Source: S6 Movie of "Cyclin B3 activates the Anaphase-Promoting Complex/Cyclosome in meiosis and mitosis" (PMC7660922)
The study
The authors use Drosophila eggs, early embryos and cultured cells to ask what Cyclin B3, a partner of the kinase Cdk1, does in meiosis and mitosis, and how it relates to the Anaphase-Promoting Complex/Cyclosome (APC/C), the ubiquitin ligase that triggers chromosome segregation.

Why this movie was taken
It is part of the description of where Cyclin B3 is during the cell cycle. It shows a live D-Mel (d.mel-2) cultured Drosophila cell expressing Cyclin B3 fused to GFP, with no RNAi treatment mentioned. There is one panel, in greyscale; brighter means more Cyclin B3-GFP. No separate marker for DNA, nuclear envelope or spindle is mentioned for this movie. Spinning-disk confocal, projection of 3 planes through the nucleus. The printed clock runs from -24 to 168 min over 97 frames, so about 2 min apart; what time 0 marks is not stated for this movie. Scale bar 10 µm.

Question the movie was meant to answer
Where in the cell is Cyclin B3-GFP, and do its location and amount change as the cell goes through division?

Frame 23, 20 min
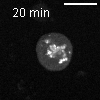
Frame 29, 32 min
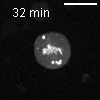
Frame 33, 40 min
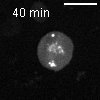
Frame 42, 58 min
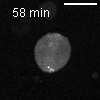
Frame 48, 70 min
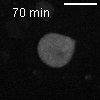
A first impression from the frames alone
Cyclin B3 is lost in order: aligned material first, polar groups later. Seen: at 32-40 min the outlying groups are brighter than the plate. They stay bright while the plate fades, then break into dots at 52-58 min and vanish by about 64 min. Inference: if these groups are uncongressed chromosomes, binding of Cyclin B3 may depend on each chromosome's attachment or tension, with aligned chromosomes releasing it first. Alternatives are centrosomal cyclin, cyclin-rich heterochromatin, or overexpression aggregates that dissolve. A chromosome-by-chromosome release would not be explained by a global change in Cdk1 or APC/C activity.

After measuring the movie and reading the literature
Cyclin B3 leaves chromosome plate before polar spots
In the one dividing fly cell that could be measured, fluorescent Cyclin B3 faded from the lined-up chromosomes about nine minutes before it faded from a bright group near one end of the cell, and nothing in the film shows whether that group is a spindle pole or stray chromosomes.

What cannot be tested comes first. This live cell has no DNA or centrosome label, and no second Cyclin B3 movie is bright enough to show the sequence. Everything below on Cyclin B3 timing rests on one cell, and the lag on one of its two polar groups.

In that cell, Cyclin B3-GFP marks a chromosome plate and bright groups toward both ends of the spindle. The first reader saw the plate fade first, and the pixels agree. Across six thresholds, half-loss falls at 37-41 min for the plate and 49-50 min for the lower group. Because polar pixels are clipped, I also compared only unsaturated ones: at 40 min the plate is at 0.61 of its earlier level and the lower group at 1.08. Some readings soften the picture. At 50 min the two relative levels are equal, the slopes are similar once decline begins, and the upper dot flickers so much that it yields no half-time. Meanwhile whole-cell signal is flat and the cytosol brightens, so material is being released into the cytoplasm more than destroyed.

What the groups are stays open. The authors call them spindle poles; their fixed cell has one GFP spot clear of the DNA and one at its edge. The upper dot is the size of CycB-GFP pole spots in S3. The lower group, which carries the lag, is three to seven times larger at 22-34 min, has several dots and seems tied to the plate by a strand at 22-24 min. The upper dot also lies about 4 um from the end of the spindle-shaped haze at 54 min, and S8 shows no pole spots. Those measurements count against a purely centrosomal reading, so I hold it at about 50%, with stray chromosomes, perhaps clustered with a centrosome, at about 33%.

Even if chromosomes are present, the groups lose signal without joining the plate. The film therefore gives no positive evidence that alignment or tension triggers release; that mechanism is untested.

The order resembles a published one: in S2 cells centrosomal Cyclin B1 is the last pool to go. One of three CycB-GFP movies here shows plate before poles; S4 and S5 do not. The paper names both Cyclin B3 locations, but I found neither a statement nor a plot of their order in its text or in Figs 2, 3, S2 and S3. What remains new is narrow: one cell in which Cyclin B3 leaves the plate before a polar group while its total is unchanged. Labelled DNA and centrosomes would decide.

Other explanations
(1) Uncongressed chromosomes, alone or clustered with centrosomes, that keep Cyclin B3 longer: about 33%. For: size of the lower group, 2-4 dots, strand to the plate, origin among nuclear fragments at 8-20 min; a control cell in S1 has faint H2A-RFP trailing off the plate. Against: the groups never join the plate; signal goes without visible congression, which does not favour an alignment rule; authors name them poles; no DNA marker.
(2) Overexpression aggregates or cyclin-rich heterochromatin: about 14%. For: the paper reports toxicity and that the highest expressers tend not to divide; this cell divides only at about 128-132 min; S8's dim cell lacks the spots. Against: position at both ends of the spindle axis, and fixed-cell spots (which could also be aggregates).
(3) Saturation, focus or the plate turning out of the three planes: about 3%. Against: the lag survives six thresholds and the saturation-free test while cytosol rises. For: upper-dot flicker shows that focus does matter for small objects.
(4) Photobleaching as cause of the order: unlikely, since the whole-cell sum is flat over 32-60 min.

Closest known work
Nearest: PMC6706241 (opened, passages read). In Drosophila S2 cells, cytoplasmic Cyclin B1-GFP falls at anaphase onset and the centrosomal pool is the most resistant. Same: fly culture cells, polar pool last. Differs: Cyclin B1, destruction. Left as new: for Cyclin B3, in one cell, plate before a polar group whose identity is open, with total signal unchanged.
PMC7660922 (source, opened): both locations, no order found.
PMC6446853 (opened, passages): human cyclin B1 at unattached kinetochores, lost on microtubule attachment; resembles the first reader's idea but concerns kinetochores and cyclin B1.
PMC2991249 (opened, passages): C. elegans CYB-3 and checkpoint relief; no comparable release order in what I read.
PMC11445581 (not opened, search abstract only): spatial control of APC/C and cyclin B1.

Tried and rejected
Saturation and threshold as the cause of the lag. Bleaching over 32-60 min. S8 as a repeat: strongest metaphase GFP peaks fall on the chromosome region or within noise, no pole pair; the S8 chromosome/cytosol ratios were dropped because cell thickness confounds the mask. Timing the upper dot: too unsteady. Treating all polar material as single centrosomes: fails on size for the lower group and on position for the upper dot. Dating anaphase from the haze splitting at 60-64 min: suggestive only.

